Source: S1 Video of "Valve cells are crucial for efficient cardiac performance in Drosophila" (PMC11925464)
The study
The authors disturb the two cells that form the valve between the heart chamber and the aorta, using valve-specific drivers, and test what this does to heart function, hemolymph (insect blood) transport and larval crawling.

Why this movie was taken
It is part of the introductory description of the heart. It shows the beating heart of a third-instar larva in one greyscale panel; no genetic manipulation is mentioned. Genotype, imaging mode and any fluorescent marker are not stated for this movie. A small still picture at top left shows a whole larva with a box, apparently marking the filmed region. Printed labels point to the intracardiac valve cells, the heart with cardiomyocytes, three sites of inflow cells ("ostia") and pericardial nephrocytes. The aorta side, anterior, is inferred to be left. White pointers, yellow curved arrows at the ostia and a red arrow at the valve are drawn annotations, not signal. No clock or scale bar is visible; frame interval and playback speed are not given.

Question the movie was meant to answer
How do the heart wall, the ostia and the valve cells move during the heartbeat, and how are their movements related in time?

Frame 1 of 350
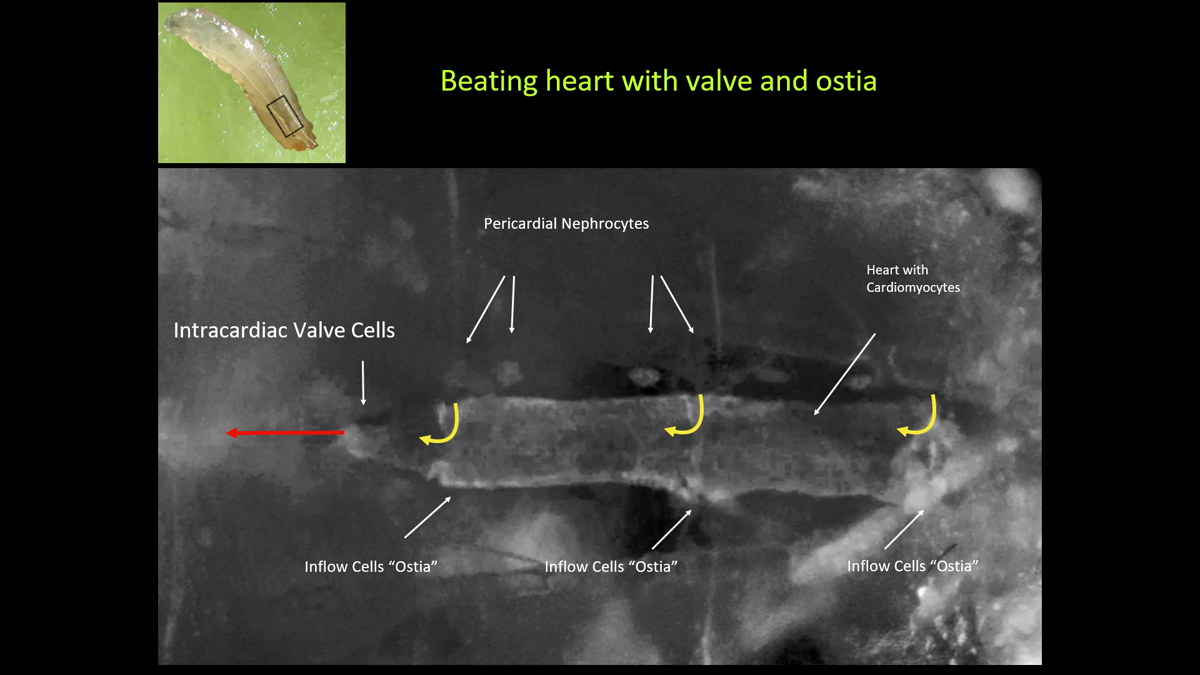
The larval fly heart is a blind-ended muscular tube that drives hemolymph forward into the aorta, and this movie asks how its wall, inlets and outlet are timed against one another. Thin cardiomyocytes form the wall. In the Drosophila heart generally, they relax so that hemolymph from the body cavity enters through paired ostial cells, then shorten circumferentially to squeeze it anteriorly; the ostia are thought to close passively, like flap valves (PMC5715677). Two intracardiac valve cells face each other at the heart–aorta boundary; other work describes them as rounded and sealing during filling, flattened and open during ejection (PMC13156796). Pericardial nephrocytes lie alongside and filter the hemolymph; they do not pump.

Here the chamber is wide, its two walls well separated from the posterior ostia to the anterior pair, which fits a relaxed, filling or filled heart, though only a narrower frame can confirm diastole. The wall thickens and bulges at the middle ostia, but whether all of that bulge is inflow cells, and whether their lips are open, cannot be resolved. Just ahead of the anterior ostia the tube tapers to the valve cells, which form a compact mass in the narrow outlet, probably closed. The drawn arrows give expected flow; no moving hemolymph is visible yet.

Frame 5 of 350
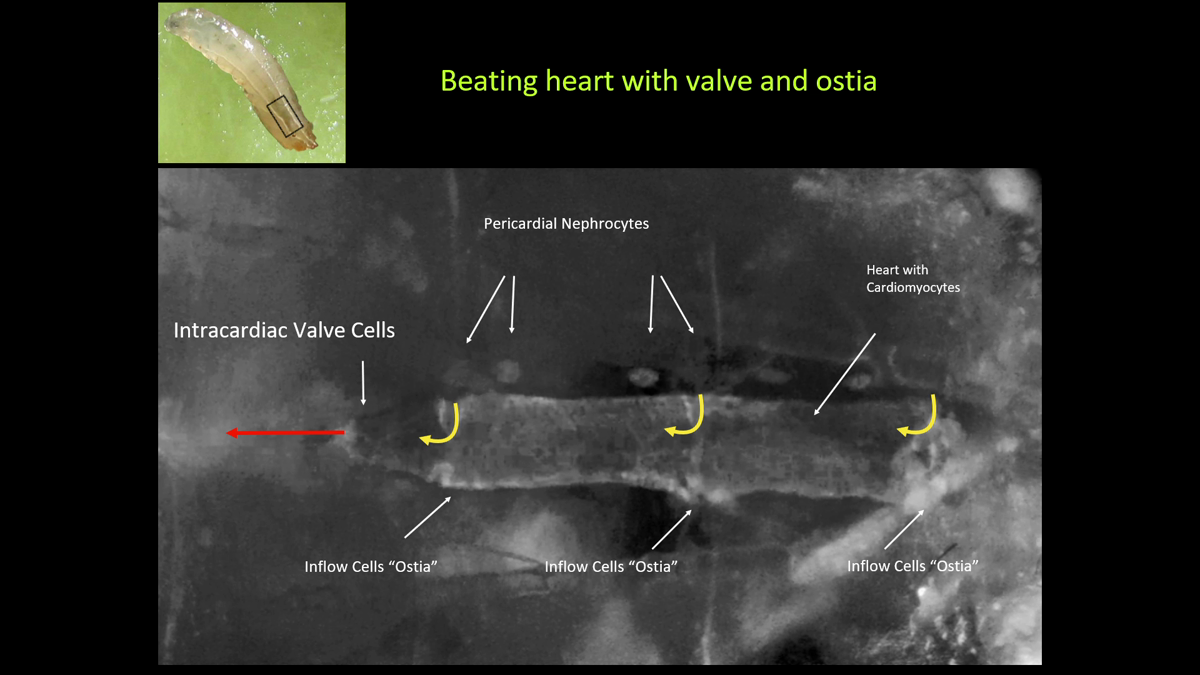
The outlet changes before the pump does: the intracardiac valve cells thin while the cardiomyocytes are still relaxed. The compact mass in the narrow outlet loses its heart-side bulk by frame 3 and then fades step by step to a thin, curved rim, leaving the tapered lumen between it and the anterior ostia darker and broader. The rim still runs across the aortic end of that lumen, so the cells have flattened toward the aorta without visibly parting. The chamber has not begun to eject; its front part is even a few per cent wider than at the start, so the last filling is still under way.

One reading is that the valve cells flatten as the heart finishes filling, perhaps pressed forward by hemolymph or reshaped by their own contractile apparatus. A shift of the cells out of the focal plane could look similar, and no clear passage into the aorta is resolved. The inflow cells at the anterior ostium change only slightly in outline, too little to call their lips open or closed. Whether chamber narrowing follows will decide if this is a step toward opening ahead of systole.

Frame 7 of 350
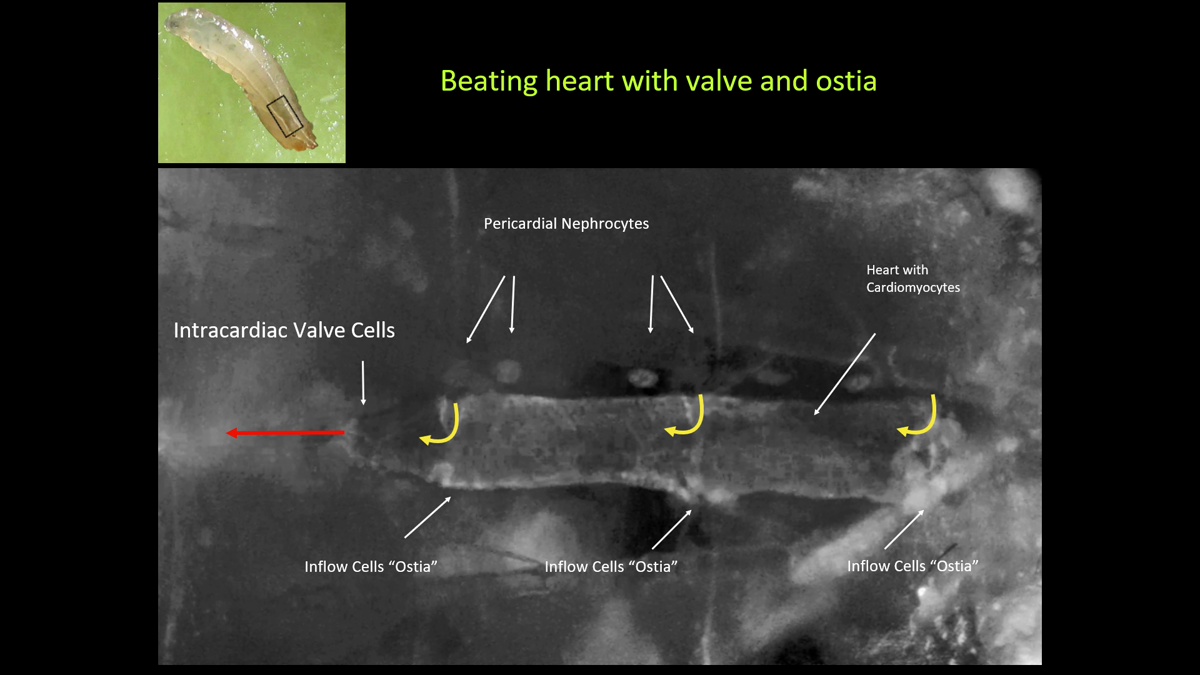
The heart stays relaxed, and the valve cells go on thinning slightly within the form they had just taken. The cardiomyocyte walls remain as far apart as before from the posterior ostia to the anterior pair, so no contraction wave has entered the filmed segment. At the aortic edge the valve cells still form a thin rim around the dark, tapered outlet; it is a little fainter and more spread along the edge than two frames earlier, and it still crosses the aortic end. The inflow cells at the anterior and middle ostia keep their outlines.

This persistence suggests that the valve rearrangement is a sustained state, not a brief twitch, and that the valve cells can hold it without the wall squeezing on them. Probably the heart is in late diastole, with pressures nearly balanced. Thinning is therefore not the same as opening: no gap between the cells can be seen, and whether systole follows directly is still open.

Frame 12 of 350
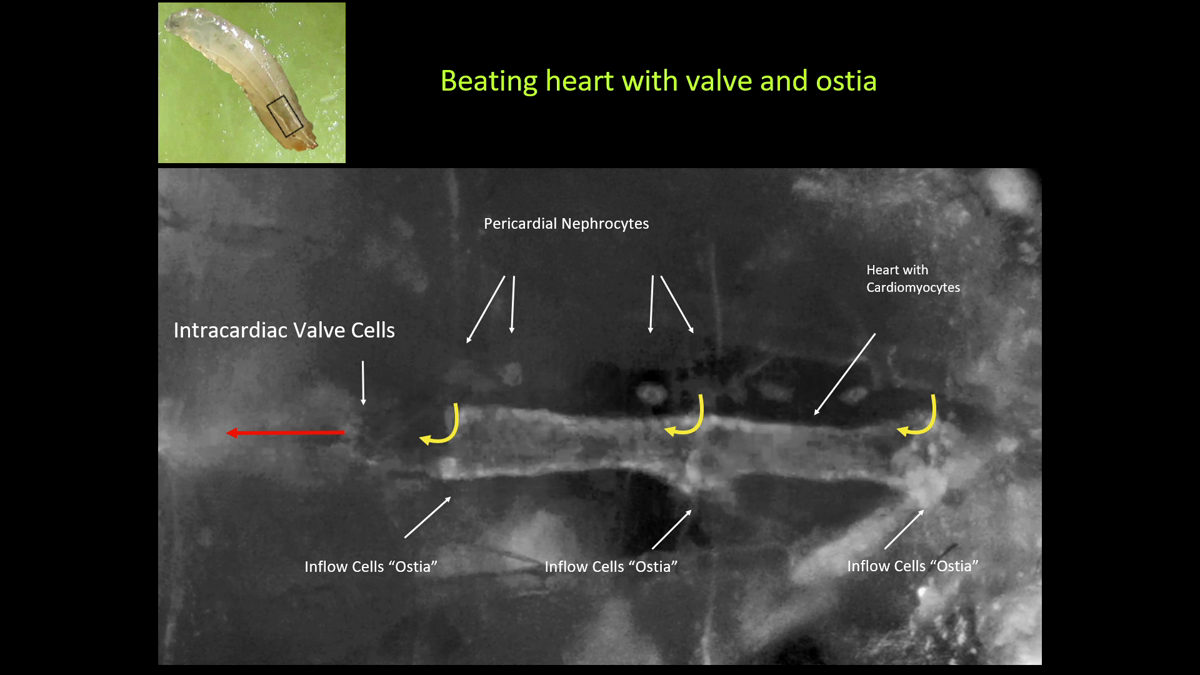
Systole begins at the back of the heart: the cardiomyocytes behind the middle ostia start to shorten at frame 10, when the wall near the anterior ostia has hardly moved, and by frame 12 the whole filmed tube is narrowing fast. Both walls draw inward and look brighter and denser, as expected of shortening cells that thicken. This confirms that the earlier wide chamber was diastole.

The chamber behind the middle ostia has narrowed to a little over half its width, while the region at the anterior ostia keeps nearly three quarters. With the earlier start at the back, this supports a fast contraction travelling forward toward the aorta. The neighbouring pericardial nephrocytes shift toward the heart, probably pulled through matrix attachments.

At the middle ostium, the inflow cells move inward with the wall and their dark cleft is no longer distinct, consistent with lips pressing shut, though closure is not resolved. The valve cells had thinned several frames before this squeeze, so ejection pressure did not cause that change. Their rim is now blurred and its opening unclear.

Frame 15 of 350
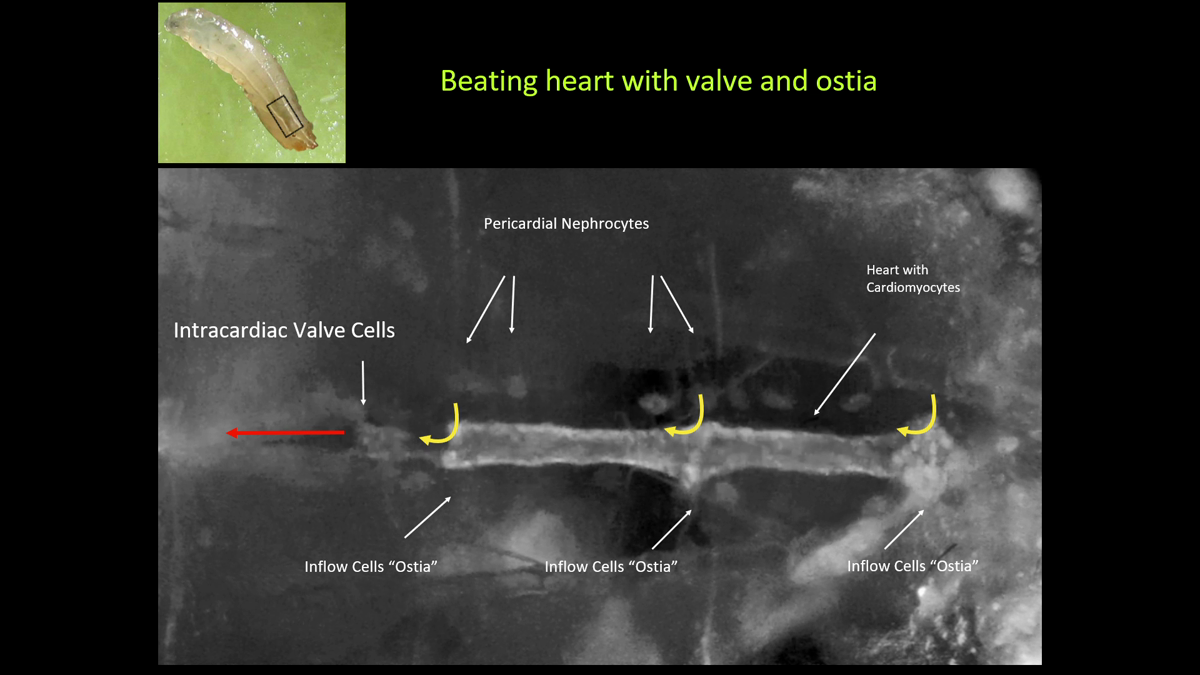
Systole runs to near completion, and in these few frames the valve seems to part and then begin to close. At frame 13, with the chamber still narrowing, the thin valve rim breaks up at the aortic edge and a dark lumen appears in the aorta just ahead of it. This fits opening under ejection, although the gap is faint here and flow is not resolved. By frames 14 and 15 denser tissue fills the outlet from its heart side while the aortic lumen darkens and broadens further. This suggests closure around end-systole, before refilling, which would hold expelled hemolymph in the aorta. Passive crowding as the outlet narrows, or cells moving back into focus, could look similar.

The cardiomyocytes shorten fastest at first, then almost stop, leaving a slender tube with dense walls. The region behind the anterior ostia, which lagged before, now narrows most and catches up with the posterior chamber, supporting a contraction that moves forward.

At the middle ostium, the inflow cells collapse into a narrow dense band across the wall, which alone does not show whether the lips are shut. The wall pulls away from an oval cell just behind, probably a pericardial nephrocyte. It stays drawn to a point at the ostium, where fine strands insert, probably suspensory fibres or alary muscles that the contraction stretches. Such tethers could store recoil for refilling.

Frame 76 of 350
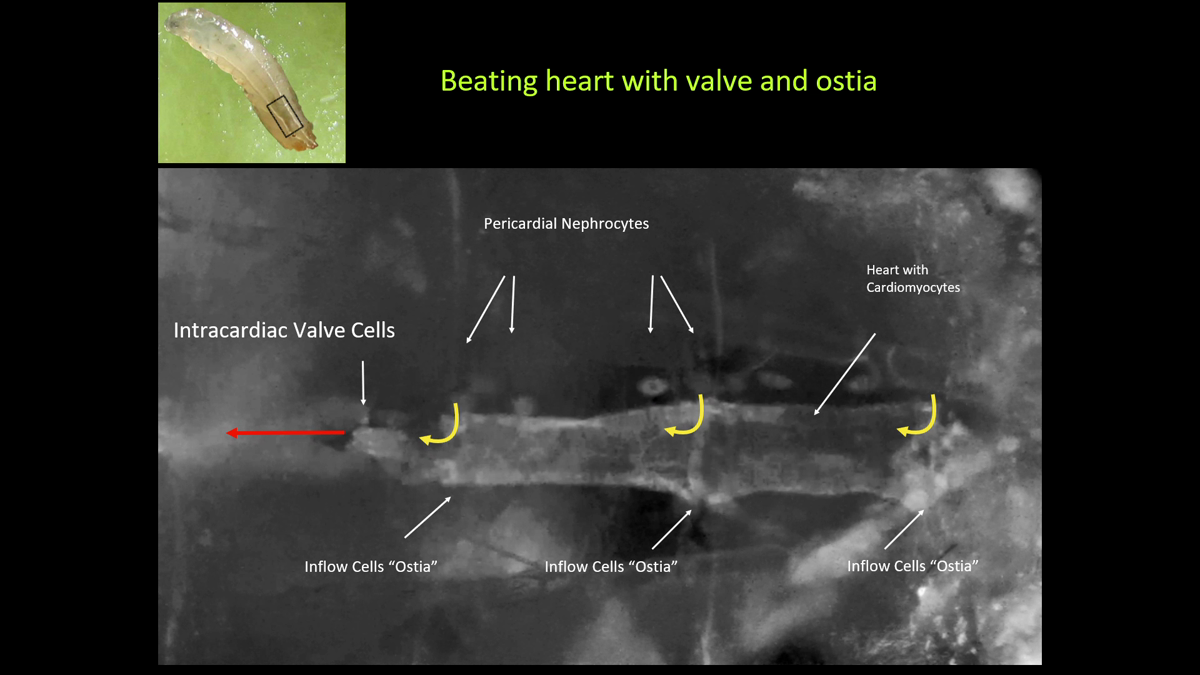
The heart is refilling several beats later, and the valve cells now form a compact oval plug in the outlet, where they would keep aortic hemolymph from being drawn back. The cardiomyocytes lengthen quickly at first, then more slowly, and the whole filmed segment is already close to its full width for this beat. The two ends relax almost together. The stretch behind the anterior ostia looks narrow because it now fills less: from the squeeze near frame 69 its relaxed width is about 15–20% smaller than in the beats just before, though a small change in focal plane could contribute. The pericardial nephrocytes return outward with the wall.

The valve sequence repeats over four squeezes: the cells thicken into a plug by the end of each squeeze, stay compact through most of filling, thin to a V-shaped rim as the chamber reaches full width, and only then does the chamber squeeze. In these beats the thinned cells still meet at the aortic end before contraction. This recurrence makes chance focal drift unlikely and favours a regular valve cycle, though a clear passage is not resolved.

The inflow cells' band at the middle ostium persists, stretched, across the relaxed chamber, so it does not report closed lips.

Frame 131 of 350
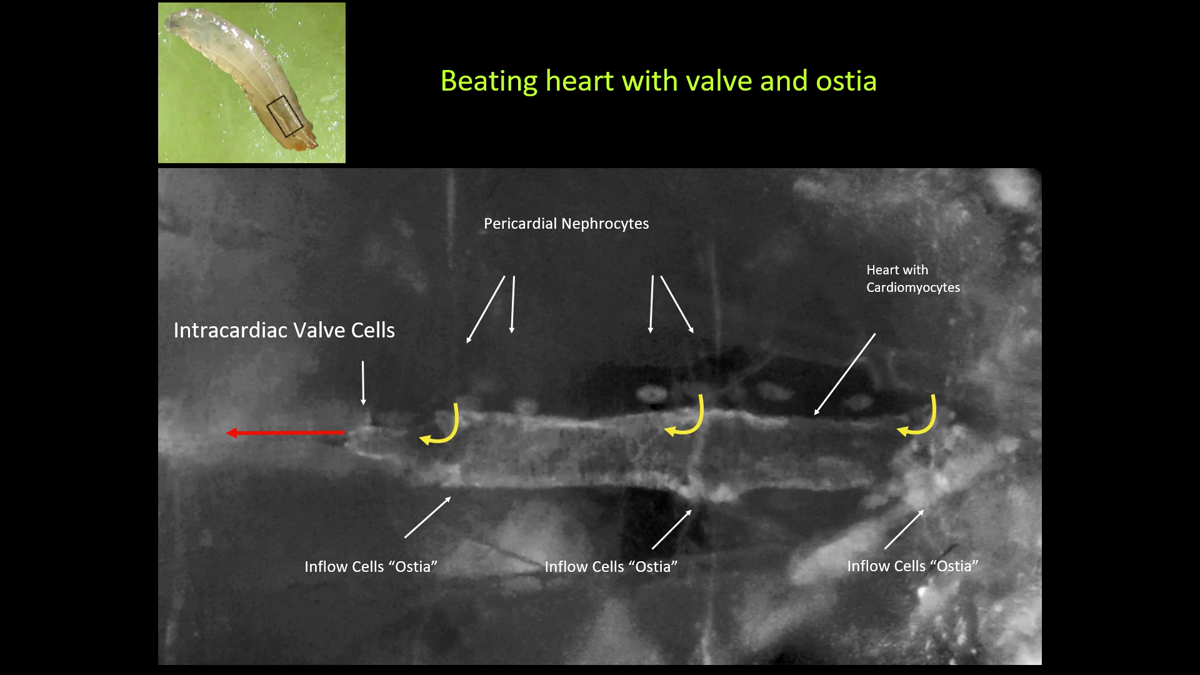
The heart is again relaxed and full, with the valve cells thinned ahead of the next squeeze, so the order of events is unchanged. They now line the outlet as two slender strips that converge toward the aorta, making a V whose tip is still joined. The cells have flattened, but the outlet is probably not yet open. Opening comes with the squeeze itself: in the contractions near frames 98 and 114 the strips part and a dark channel runs between them into a widening aortic lumen. Within about four frames tissue closes that channel, before the chamber refills.

The cardiomyocytes regain most of their width quickly, the pericardial nephrocytes moving outward with them, then barely move. The valve cells stay compact through this fast refilling and flatten as it finishes. Forces from the last filling therefore remain a possible trigger, alongside the cells' own contractile apparatus; other work attributes their switch between spherical and flattened shape to crisscross myofibrils, large membrane compartments and hemolymph pressure (PMC13156796).

At the middle ostium two lobes bulge from the wall, but the contracting wall leaves the rear one behind, so that lobe is probably a neighbouring nephrocyte and not an ostial lip. No ostial opening is resolved.

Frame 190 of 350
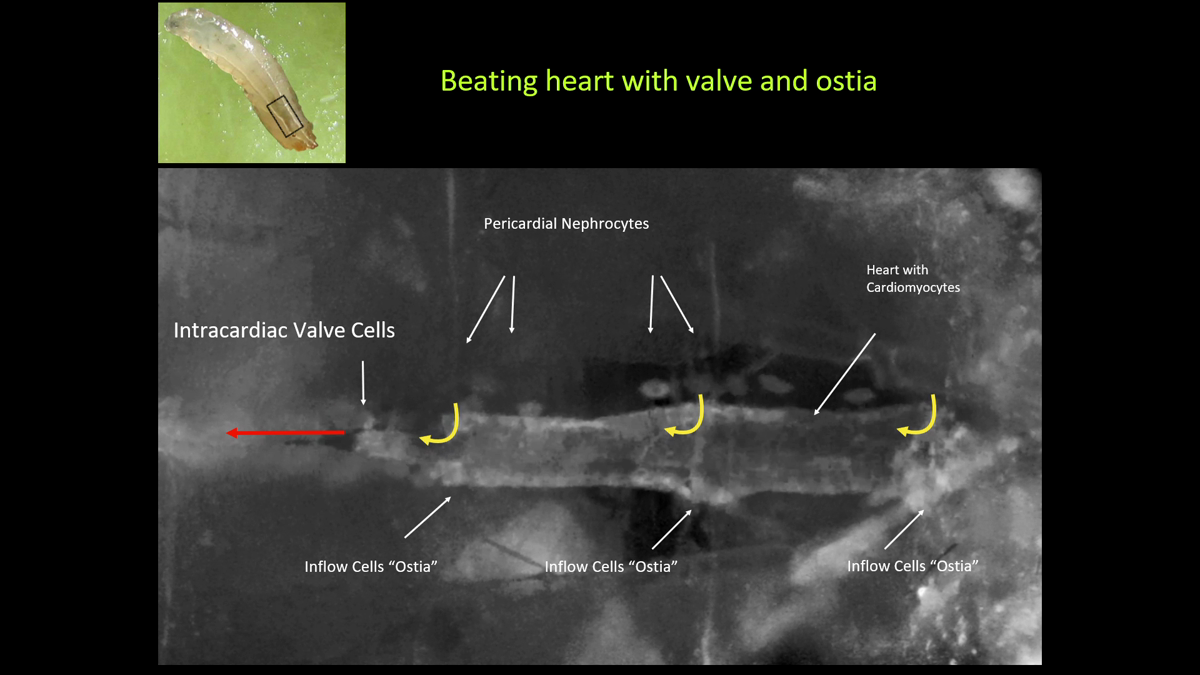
The heart is refilling against a closed-looking outlet, four contractions later. Beats and wall excursion are steady within this stretch, but the contractions come every 16–17 frames, slower than the 12–16 of the first beats, and the chamber fills less widely than it did then. The valve cells have regathered into a compact plug, whereas in the earlier relaxed state they lined the outlet as two strips. The cardiomyocytes have already regained most of their width.

The valve and wall cycle at the same rate but out of phase. In each squeeze the joined strips part within about a frame of the wall's fast shortening, as at frames 133–134 and 185–186, and the dark channel between them becomes continuous with a longer aortic lumen. An arch of tissue then closes the heart side of the channel and thickens into the plug before the chamber widens. As refilling proceeds, the plug shifts forward and the dark aortic lumen shortens again. This is the clearest support yet for opening during ejection and closure before filling.

The plug then persists into a nearly full chamber and thins while the wall is still wide, which argues against simple coupling of valve shape to chamber width. A shared pacemaker signal, hemolymph pressure or both could set the order. Inflow through the ostia remains unresolved.

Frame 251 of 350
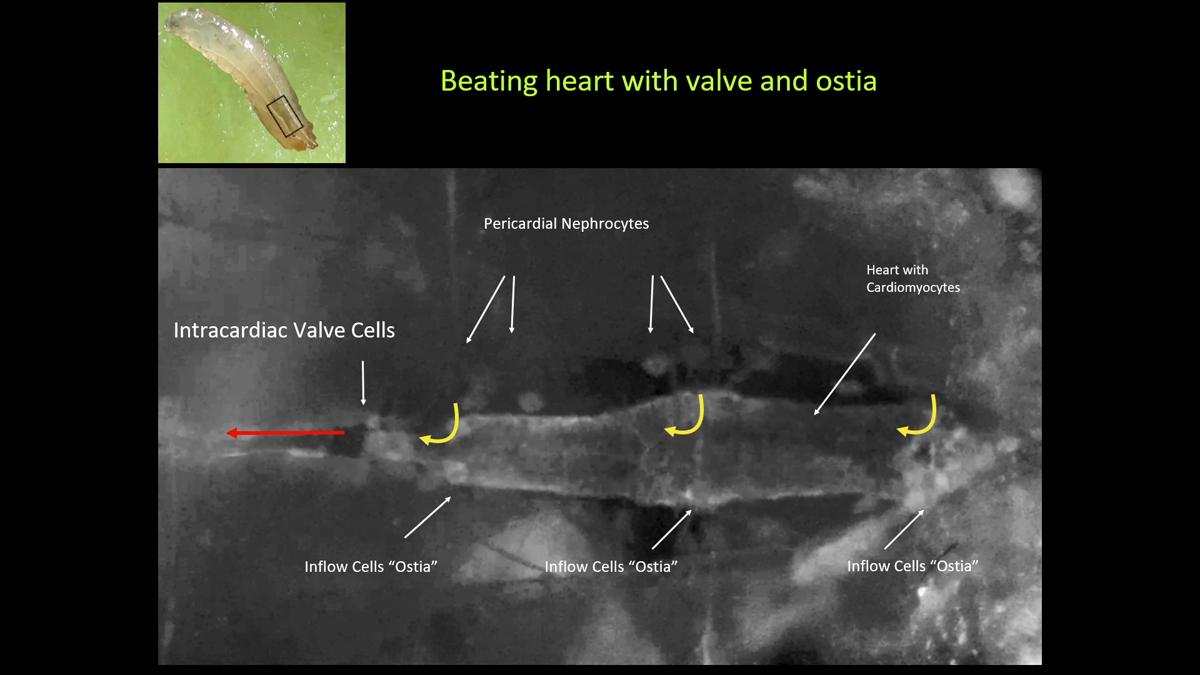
The heart keeps the same order of pumping but quickens and fills more: contractions shorten from about every 16 frames to every 14, and the relaxed chamber around the middle ostia becomes about a quarter wider. The walls also look thinner, so a changed focal plane could explain part of the width, but not the rate. The cardiomyocytes still contract abruptly, hold a narrow tube briefly, then regain most of their width in a fast relaxation that slows near full diameter.

The valve cells again form a compact plug during refilling. In the squeeze just before, at frames 244–246, they were parted by a dark channel that ran straight into the aorta, and by frame 248, before the wall had widened, the plug had closed it. A dark space borders the plug's aortic side, with one aortic wall visible as a thin strip. This is probably aortic lumen ahead of a closed valve. It is longer and wider at end-systole and shortens as the heart refills, as expected if ejected hemolymph enters the aorta and then moves on, though no moving hemolymph is resolved.

The pericardial nephrocyte beside the middle ostia moves only about a quarter to two fifths as far as the adjacent wall, so any coupling there is loose. Strands tightening between the ostial wall and surrounding tissue are better candidates for storing recoil.

